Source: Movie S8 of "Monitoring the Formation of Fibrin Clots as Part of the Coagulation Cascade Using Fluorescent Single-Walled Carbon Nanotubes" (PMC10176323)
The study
The authors use near-infrared-fluorescent single-walled carbon nanotubes, coated with DPPE-PEG so that they bind fibrinogen, to study blood coagulation in vitro. Thrombin is the enzyme that converts fibrinogen to fibrin. There are no cells.

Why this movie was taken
It is one of a set of droplet recordings with different fibrinogen or thrombin concentrations, in buffer or serum. Here a 20 µl droplet of nanotubes (1 mg/l) in 10% fetal bovine serum with 0.02 mg/ml fibrinogen, the lowest of three fibrinogen concentrations, lies on a microscope slide without imposed flow. Thrombin (10 µl, final 13 µg/ml) is added by hand a few seconds into imaging; the exact moment is not stated. Single greyscale panel: the signal is nanotube emission above 900 nm, excited at 730 nm, 100x objective. Fibrinogen and fibrin are not labelled. Images every 200 ms (150 ms exposure), clock 0 to 599 s; many frames in the file are repeats. Scale bar 10 µm.

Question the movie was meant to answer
How do individual nanotubes move before and after thrombin is added, and does their movement change over time at this fibrinogen concentration?

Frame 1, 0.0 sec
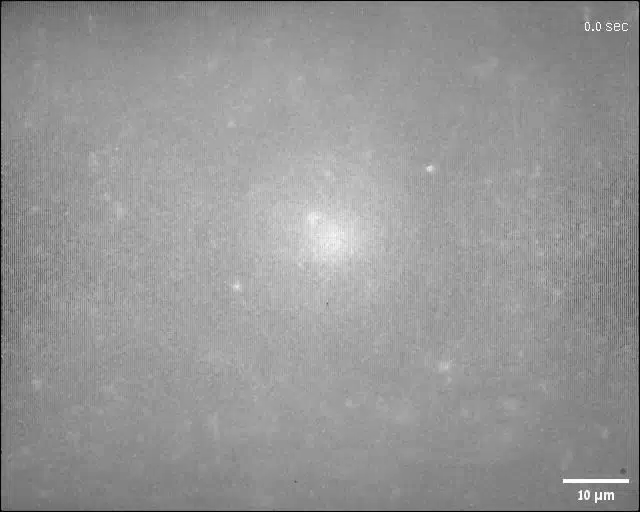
The system is the last step of coagulation, rebuilt without cells. Fibrinogen, the soluble precursor, is dissolved in dilute serum with nanotubes whose DPPE-PEG coat binds it. From other work, thrombin clips the fibrinopeptides off fibrinogen, exposing knobs that dock into pockets on neighbouring molecules; the resulting monomers stack into half-staggered protofibrils, which bundle and branch into a gel. Only the nanotubes emit here, so fibrin must be inferred from how they move: free tubes should jitter and drift, while tubes caught on fibres or in a mesh should slow or stop. At 0.02 mg/ml, fibrinogen is roughly a hundredfold below plasma levels, so the experiment asks whether so little can still form enough fibrin to hold them.

At clock zero thrombin has presumably not arrived, and the fibrinogen should still be soluble. The nanotubes are dispersed: a few compact spots lie in focus among many faint, hazy ones, which fits tubes spread through the depth of the liquid, and no strands or large clusters stand out. The broad central glow probably combines out-of-focus emission with uneven illumination, so it is not evidence of clotting. The sharpest spots could be slow tubes, small bundles or tubes stuck to glass; one frame cannot show which are mobile.

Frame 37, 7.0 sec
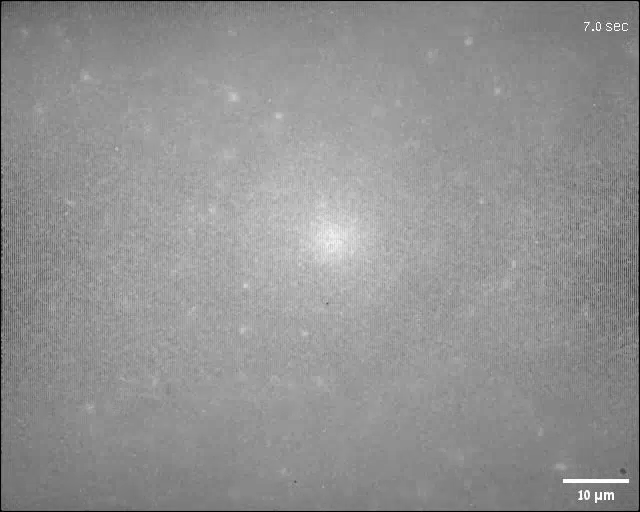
The nanotubes are still moving freely through the liquid, with no sign of a fibrin mesh holding them. The sharp spots seen at clock zero are gone within about a second, and each later moment shows a different scatter of spots, so the earlier suggestion that those tubes were slow or stuck to glass can be dropped. Thermal diffusion could explain this turnover: a freely diffusing tube probably moves a few micrometres in a second, enough to leave the thin focal layer while others enter. A few spots are smeared, probably by motion during the exposure or defocus. Individual tubes cannot be followed at this spacing, so slow drift of the liquid may also contribute.

No surge of flow or abrupt change marks thrombin's arrival. Even if it has been added, it must first mix in and cleave fibrinogen, and fibrin assembly has a lag, so free motion now cannot date the addition. The central glow stays fixed while the tubes change, supporting uneven illumination as its main cause.

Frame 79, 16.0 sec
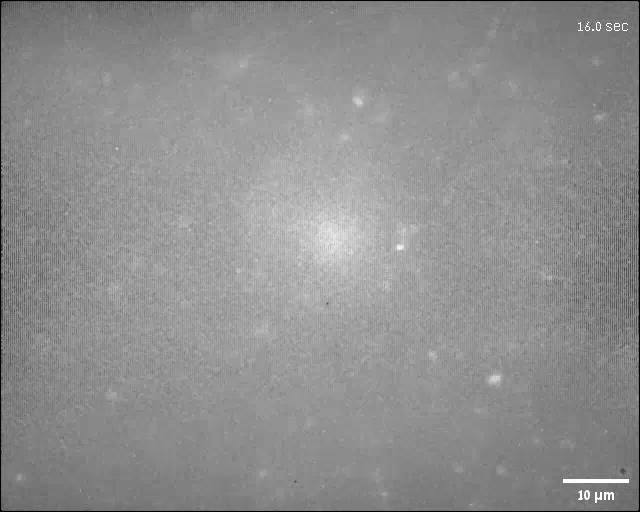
The nanotubes still move freely, and nothing yet shows fibrin slowing or holding them. Over these nine seconds, each moment sampled, one to two seconds apart, has a largely new scatter of tubes, and no bright tube clearly keeps its place. A few look streaked, as expected if they moved during the exposure, although a long or bundled tube could look similar. The few bright spots now present, one beside the central glow, are probably tubes or small bundles passing through focus; similar ones came and went earlier, so they do not show aggregation. The tiny points that never move are probably camera defects, not captured tubes.

Thrombin's arrival still leaves no recognisable mark. If it is already present, fibrinopeptide cleavage could be under way unseen. At roughly 60 nM fibrinogen, monomers would meet slowly, and short protofibrils would probably remain too sparse to restrain a tube.

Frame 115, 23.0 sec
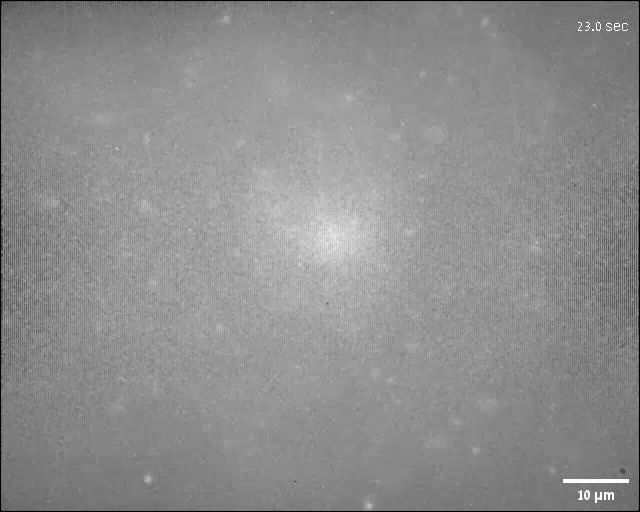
The nanotubes remain free to move, so no fibrin network able to hold them has formed within view. Over these seven seconds the in-focus tubes keep turning over from one second to the next. A spot appears beside the central glow at several moments and shifts by a micrometre or two. It may be one tube lingering near focus or several passing through, but it is not pinned. Tubes look fainter and hazier at 23 seconds, but similar dim moments occurred earlier, so this shows neither loss nor capture.

If thrombin has mixed in, cleavage is probably not what holds fibrin back: at 13 µg/ml (roughly 350 nM) it would outnumber fibrinogen several-fold, and from known kinetics should release fibrinopeptide A within seconds. The slower steps would be mixing and then assembly of scarce monomers into protofibrils and fibres. Short oligomers could already coat some tubes, but would slow them too little to detect here.

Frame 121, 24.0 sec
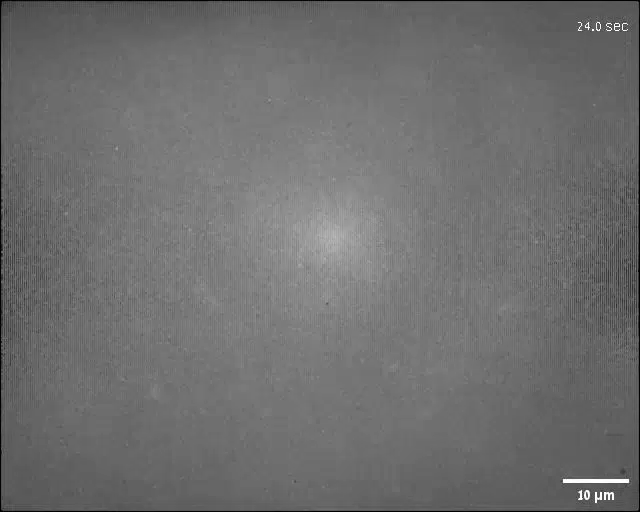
The liquid has probably just been disturbed by the thrombin addition: between 23 and 24 seconds nearly every recognisable nanotube disappears and the diffuse emission drops across the whole field, a far larger change than the earlier turnover. Adding 10 µl to 20 µl would dilute the tubes to about two-thirds, and the injected flow could sweep them so fast that each one's light smears into the background within a 150 ms exposure. A focus shift or a change in excitation or stray light could contribute, so the dimming cannot be read as a measured dilution.

This is too abrupt and uniform to be clotting, which should leave tubes visible but slowed. If the reading is right, the free motion up to 23 seconds is the baseline before thrombin, and my earlier speculation about unseen cleavage then was probably premature. Fibrinopeptide cleavage would begin only now, wherever the enzyme mixes in. Tubes reappearing would support a transient disturbance.

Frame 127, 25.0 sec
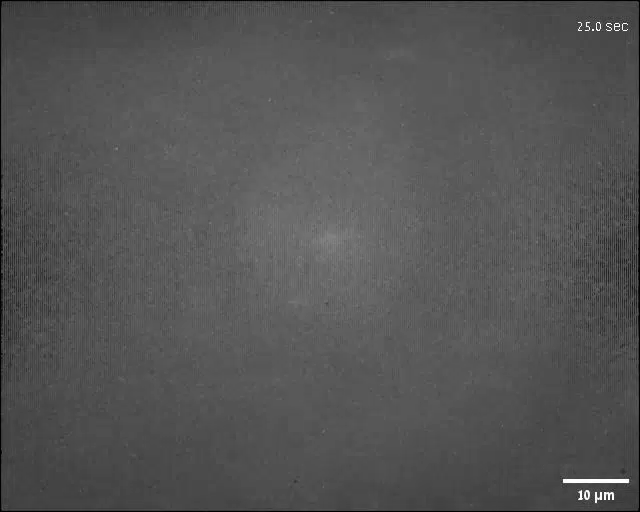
The droplet is probably still being stirred and diluted by the added liquid, with no sign of fibrin holding the nanotubes. The diffuse emission falls again between 24 and 25 seconds, over the whole field and including the central glow, and no sharp tubes have returned. Further mixing with tube-free thrombin solution could explain this, as could a focus shift, a thicker droplet or a change in stray light, so the fall does not measure dilution.

A few faint smears, one just below the glow, are elongated in roughly the same direction. If these are tubes carried by flow during the 150 ms exposure, their lengths of about 3 to 5 µm imply some 20 to 30 µm/s, faster than the earlier wandering. This weakly supports the disturbance reading. Thrombin may now be starting to cleave fibrinogen where it has mixed in, but this motion would reflect the liquid, not clotting.

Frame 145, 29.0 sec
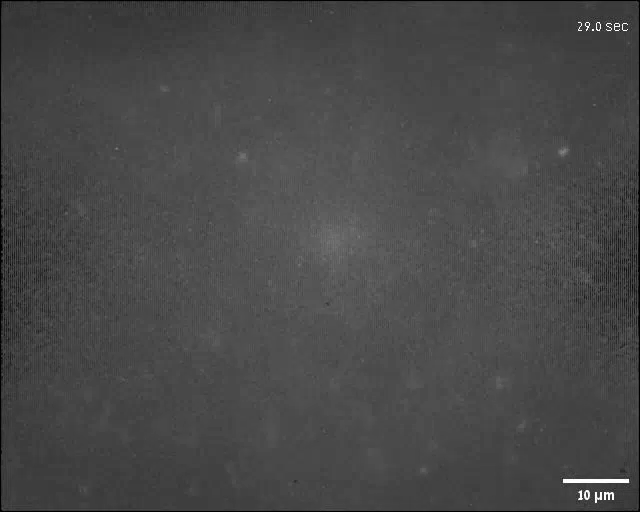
The liquid is probably settling after the addition, and the nanotubes are coming back into view but are still not held by fibrin. A few tubes reappear at 26 seconds, one streaked, almost none are distinct at 27, and many fairly compact spots are present at 28. A sparser, different set follows at 29. This return supports the transient-disturbance reading. The uneven recovery suggests residual flow or pockets of incompletely mixed liquid, although focus shifts could also contribute. The compact spots imply that those tubes move only slightly during the exposure, as expected once flow weakens, so they are not evidence of capture.

The diffuse emission stays low while tubes return, which fits lasting dilution, a thicker droplet or less stray light. If thrombin has now mixed in, it should be cleaving fibrinogen, but the dilution would also cut the scarce substrate, if the stated 0.02 mg/ml is the concentration before addition, and slow assembly further.

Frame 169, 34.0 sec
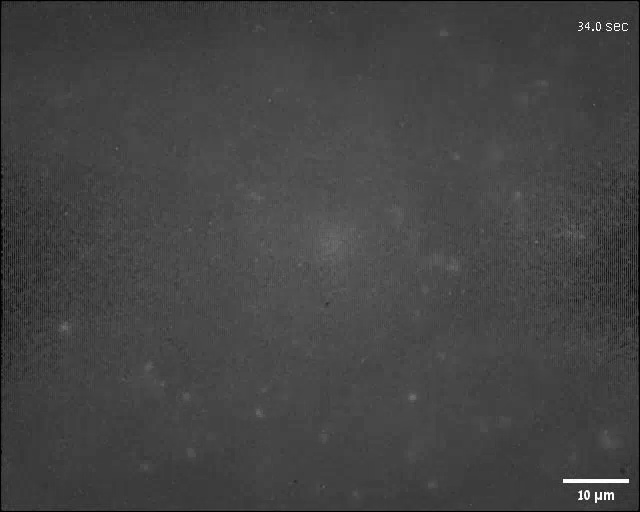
The nanotubes are again moving freely through a largely settled liquid, with no sign of fibrin holding them about ten seconds after the presumed thrombin addition. In-focus tubes are present at every second, unlike the near-empty view at 27 seconds, and most are compact rather than streaked, so the fast flow has probably died down. Their arrangement still changes from second to second.

To the right of the central glow, a spot that may be a single tube shifts by roughly 2, 1 and 4 µm in successive seconds from 31 to 34, blurring and sharpening on the way. Such uneven steps fit diffusion in and out of focus, perhaps with slight drift; the short step is not capture, because a longer one follows.

The diffuse emission remains low. Thrombin may already be cleaving fibrinogen, but monomers or short protofibrils would probably still be too sparse to restrain a tube.

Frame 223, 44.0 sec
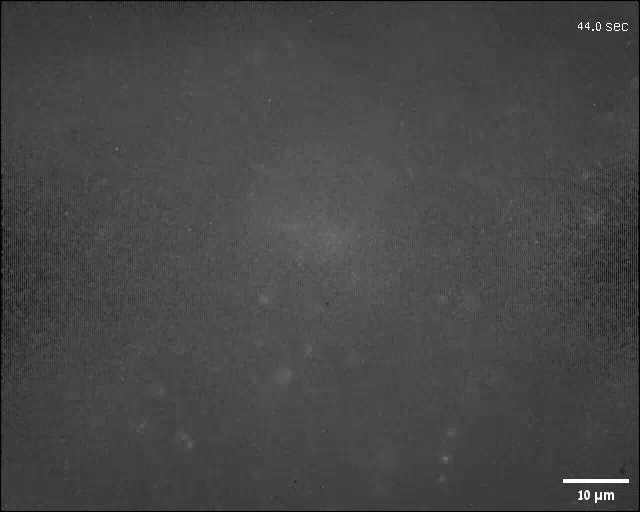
The nanotubes remain free, so about 20 seconds after the presumed thrombin addition fibrin is still not holding them in view. Their in-focus pattern is replaced between successive moments one to two seconds apart, and even the brightest tubes, such as one just below the central glow at 43 seconds, have gone or moved by the next.

At 44 seconds three tubes lie almost in line over about 7 µm, low in the field. They could hint at tubes strung along an unseen fibre, but none was there a second earlier, so chance alignment is likelier unless they persist or move together.

Fewer tubes are in focus from about 37 seconds than at 34 to 35. Uneven mixing, residual flow or a small focus change could explain this; capture should instead leave tubes fixed in place. If thrombin has mixed in, fibrinopeptide release may be well advanced, leaving the assembly of scarce monomers as the probable limit.

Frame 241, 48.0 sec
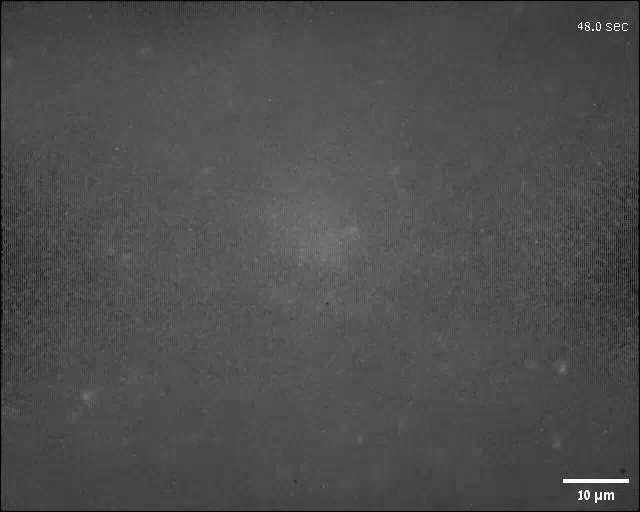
The nanotubes remain free, and nothing shows fibrin holding them about 24 seconds after the presumed thrombin addition. The row of three tubes at 44 seconds has dispersed a second later, so chance alignment was the better reading than tubes strung on a fibre. The diffuse emission starts to recover, by about a tenth over the whole field, while tubes in focus do not increase. Nanotube-rich liquid is therefore probably still being redistributed above or below the focal layer, although a changing droplet depth or focus could do the same.

A few tubes may now be traceable between seconds. One below the central glow seems to shift by 1 to 1.5 µm twice from 44 to 46 seconds, and is gone from focus by 48. From 47 to 48 seconds, one at lower right shifts by about 1.5 µm and one at lower left by about 3 µm. If these links are right, they imply diffusion near 1 µm²/s, plausible for a short tube in watery liquid; linking only nearby spots biases this low. Any fibrin oligomers are probably still too few or small to restrain the tubes.

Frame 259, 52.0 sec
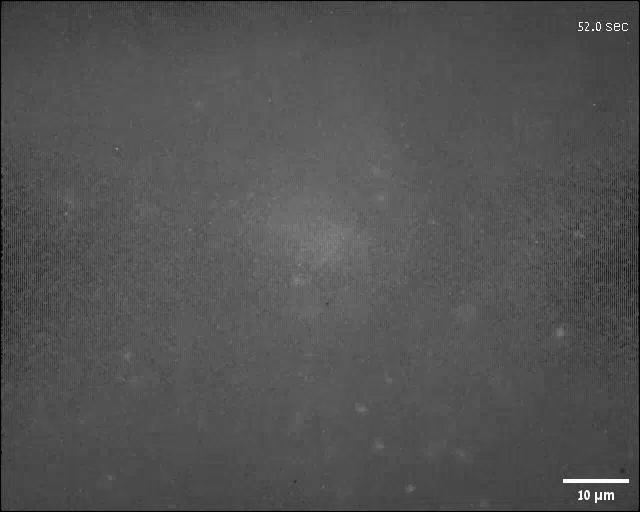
The nanotubes remain mobile about 28 seconds after the presumed thrombin addition, with no sign of fibrin holding them. One tube at lower right almost pauses, shifting by no more than about 0.3 µm from 48 to 49 seconds, but by 50 seconds it has left that spot or gone out of focus. A bright tube about 5 µm away at 52 seconds could be the same one or a newcomer, with only hazy spots in between. Low in the field, another apparent tube shifts by about 1 µm from 51 to 52 seconds, while most others cannot be followed.

With diffusion near 1 µm²/s, a step as short as 0.3 µm should occur only about 2% of the time, so one such pause among many tubes is unsurprising. A brief tether to a fibrin oligomer is possible, but lasting capture would need a tube to stay in place over several seconds. In-focus tubes thin out at 50 to 51 seconds and return at 52, so this is turnover, not a trend.

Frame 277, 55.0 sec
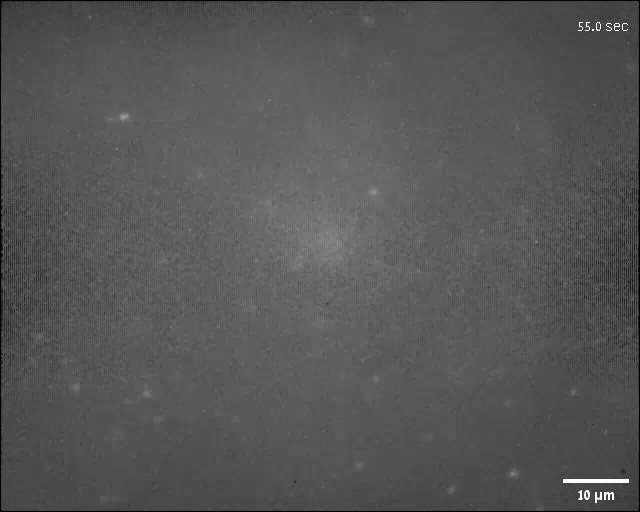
The nanotubes still move freely about half a minute after the presumed thrombin addition, and any fibrin formed so far is not restraining them. Three tubes can tentatively be followed. One at upper left, in view from 53 seconds, shifts by roughly 4 and then 3 µm, both times toward the lower right. One right of the central glow shifts by about 4 µm upward from 53 to 54 seconds, and one below the glow by about 2 and then 3 µm from 52 to 54; both are lost from focus by 55 seconds.

These paths do not all share a direction, so uniform flow cannot explain them. Diffusion probably dominates, with some residual drift possible. If the links are right, the steps imply roughly 3 µm²/s; linking all nearby tubes from 30 to 55 seconds gives about 2 (1 to 3). A tube a few hundred nanometres long could diffuse that fast in watery liquid.

The diffuse emission has kept rising and is about a quarter above its low at 34 to 36 seconds, yet no more tubes are in focus. This is probably liquid still mixing out of focus or the droplet changing depth, not clotting. The tubes report no mesh and no clear added drag.

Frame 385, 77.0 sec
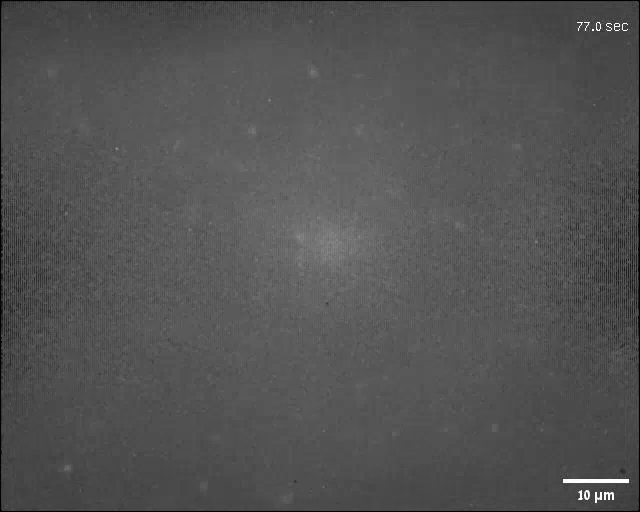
The nanotubes remain free about 53 seconds after the presumed thrombin addition, so fibrin has still formed no mesh that holds them in view. Taken second by second, those tubes that can be linked in this interval move as if diffusing at roughly 3 µm²/s (2 to 5), and almost none returns to within half a micrometre. A loose group at lower right at 70 seconds has dispersed by 73, so it was neither a growing aggregate nor a captured patch.

Spots that reappear near an earlier position are not slow tubes. The one right of the central glow at 55 seconds has blurred 3 to 4 µm away a second later and nothing is in focus there at 57. The one near the top moves more than 2 µm from 72 to 73 seconds and is lost by 75, before another appears close by at 77.

The diffuse emission peaks at 57 to 60 seconds, about a third above its low, then declines. The droplet was therefore probably still redistributing tubes or changing depth long after the fast flow ended. This whole-field rise and fall came without slowing, so it does not mark fibrin. Thrombin has probably cleaved much of the fibrinogen where it has mixed in; scarce monomers may limit assembly.

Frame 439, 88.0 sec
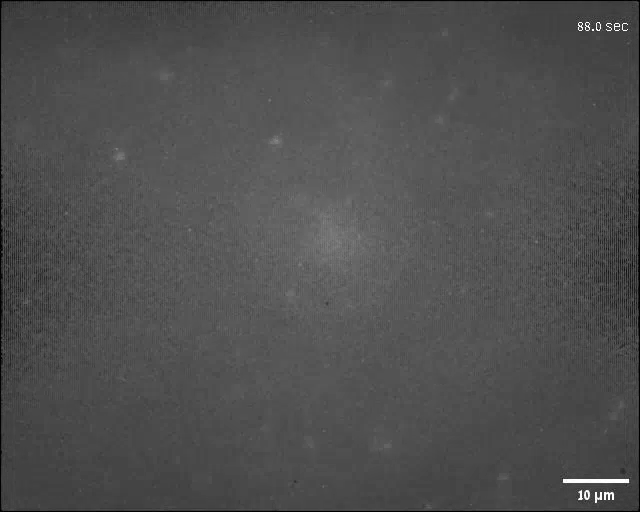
The nanotubes are still diffusing about 64 seconds after the presumed thrombin addition, so any fibrin in view has not formed a holding mesh. Most in-focus tubes are replaced between samples one to two seconds apart. One bright spot above and to the left of the central glow may be a single tube from 82 to 88 seconds. It shifts by about 2 µm in the first second, about 5 µm from 84 to 85, hardly at all from 85 to 86, and then by about 3 and 2 µm, dimming and brightening as it probably moves through focus. A second spot lay nearby at 86 seconds, so part of the path is uncertain.

Taken as one tube, the path implies roughly 1.7 µm²/s. That is lower than the 3 µm²/s suggested earlier, but six steps cannot separate the two values, and tubes of different length should differ. The one-second pause, like a 1.5 µm shift of another tube between 79 and 80 seconds, is ordinary variation, because the tube then moves on. The diffuse emission is still declining from its peak, which probably means the droplet is settling further. Fibrin oligomers may exist, but remain unseen and are probably too sparse to restrain tubes.

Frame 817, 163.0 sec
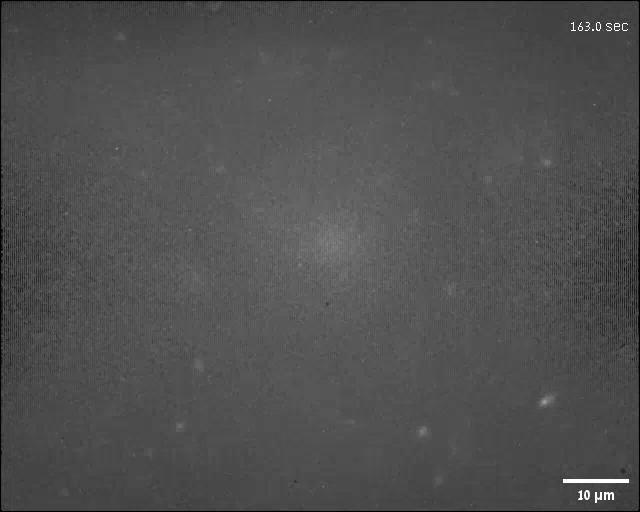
The nanotubes are still unrestrained about 140 seconds after the presumed thrombin addition, so no fibrin mesh able to hold them has formed in view. Across this interval, bright tubes that can be linked from one second to the next typically hop about 2 µm, which corresponds to diffusion near 1.6 µm²/s (1 to 2.5). Only about one in seventy-five is found within half a micrometre of its place a second later. This resembles the movement at 30 to 55 seconds, so no growing drag is evident. In other work on these fibrinogen-coated tubes, free diffusion averaged 8.9 ± 7.8 µm²/s and clotting reduced it to about 0.0002 (PMC11492180). Tubes easy to link here are probably the longer, brighter and slower part of that spread.

The brightest tube at 163 seconds, low on the right, is elongated over about 2 µm; it may be a small bundle, two close tubes or one moving during exposure, and is not evidence of a fibre. The diffuse emission is now nearly steady, so the droplet has probably settled. With cleavage probably long advanced, scarce fibrin remains the likeliest limit, though incomplete local mixing is not excluded.

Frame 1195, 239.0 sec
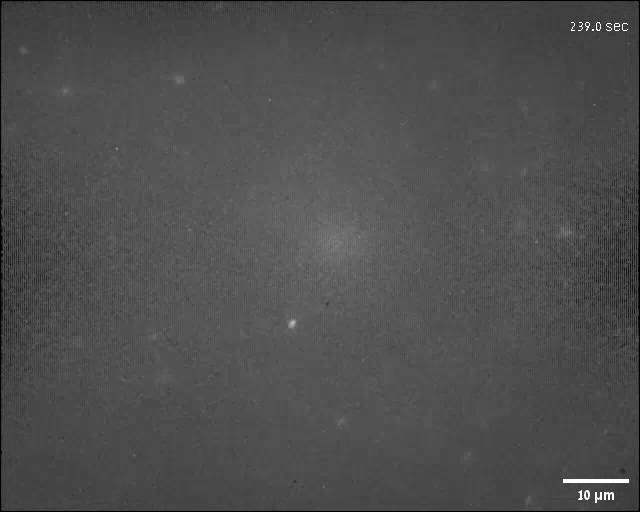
The nanotubes remain unrestrained about 215 seconds after the presumed thrombin addition, so fibrin has still formed no holding mesh in view. Tubes that can be linked from second to second still diffuse at about 1.4 µm²/s (1 to 2), much as in the interval before, and no tube stays in place. Spots at upper left at 201 and 214 seconds lie 4 to 5 µm apart and nothing persists there at 226, so even if they are one tube, it is not held.

The number of bright tubes in focus has slipped, from about ten or eleven per second around 100 to 180 seconds to eight or nine here, while single seconds vary widely by chance. No fixed tubes accumulate, so this is not capture in view. Adsorption to surfaces, slow redistribution, a small focus change or capture elsewhere could explain it. Single bright, compact spots at 226 and 239 seconds are probably different tubes or small bundles; similarly bright ones appeared before thrombin, so they do not show fibrin-driven clustering.

Serum antithrombin might be inactivating some thrombin, but at this dilution that probably takes minutes, whereas fibrinopeptide release should take seconds. Scarce fibrin therefore remains the likelier limit.

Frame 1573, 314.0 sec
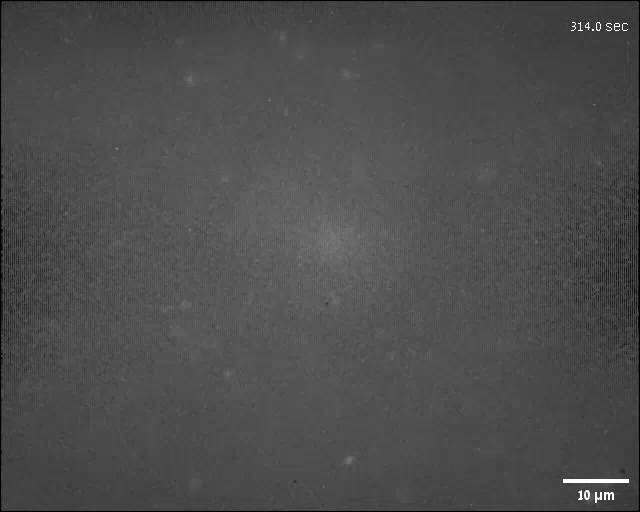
The nanotubes remain unrestrained about 290 seconds after the presumed thrombin addition, so fibrin has still built no holding mesh in view. The bright tube of 239 seconds is gone by 251. Spots at upper left at 239 and 314 seconds lie only 1.5 µm apart, but none persists there between, so they do not show a captured tube. Linked tubes diffuse at about 2.4 µm²/s (1.8 to 3.4), no slower than before.

To the upper right of the central glow, spots at 289, 302 and 314 seconds lie only about 4 µm apart in turn and could suggest one slowed tube, but the seconds between rule this out as a continuous case. A tube there moves about 3.5 µm in each of the two seconds after 289, then about 1 µm by 292, and is out of focus at 293. Nothing is in focus there at 299 and 300, and a tube present at 301 moves 2 to 3 µm per second. Ordinary mobile tubes passing through the same place explain it, so no attached fibrin is needed.

About seven bright tubes are in focus per second, slightly fewer than in the previous interval. The sparse 264 seconds and fuller 277 and 314 seconds are within chance scatter.

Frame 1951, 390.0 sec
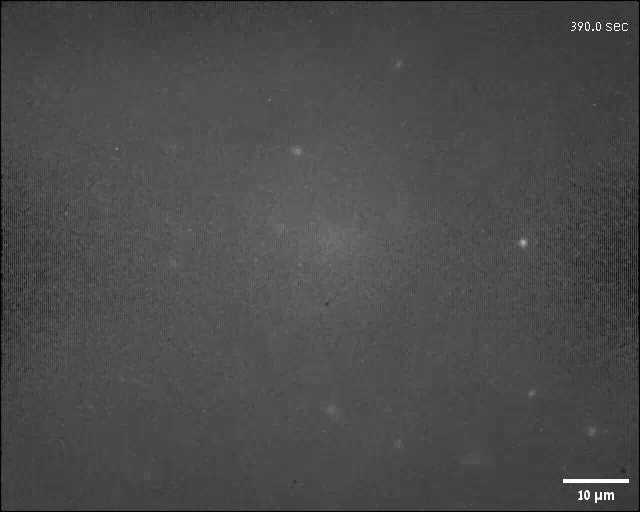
The nanotubes remain unrestrained about 366 seconds after the presumed thrombin addition, so scarce fibrin has still built no holding mesh in view. The clearest evidence is one unusually bright tube or small bundle to the lower right of the central glow. It enters focus at 373 seconds and can be followed every second to 390, wandering toward the upper right with steps mostly of 0.5 to 3 µm and one of about 5 µm. From 377 to 390 it travels about 12 µm. Its steps imply diffusion near 1.1 µm²/s, perhaps with slight drift. Being so bright, it is probably long or bundled, which would slow it without fibrin, and it never stops.

Other tubes that can be linked give a similar 1.2 µm²/s (0.9 to 1.7), within the range of earlier intervals. Below and left of the glow, faint spots shift by about 2 and then 4 µm from 314 to 340 seconds and are lost by 352; at this spacing they are probably different tubes.

About seven bright tubes are in focus per second, as in the previous interval. The sparse view at 365 seconds falls within this chance scatter, so it shows no sudden loss into clots.

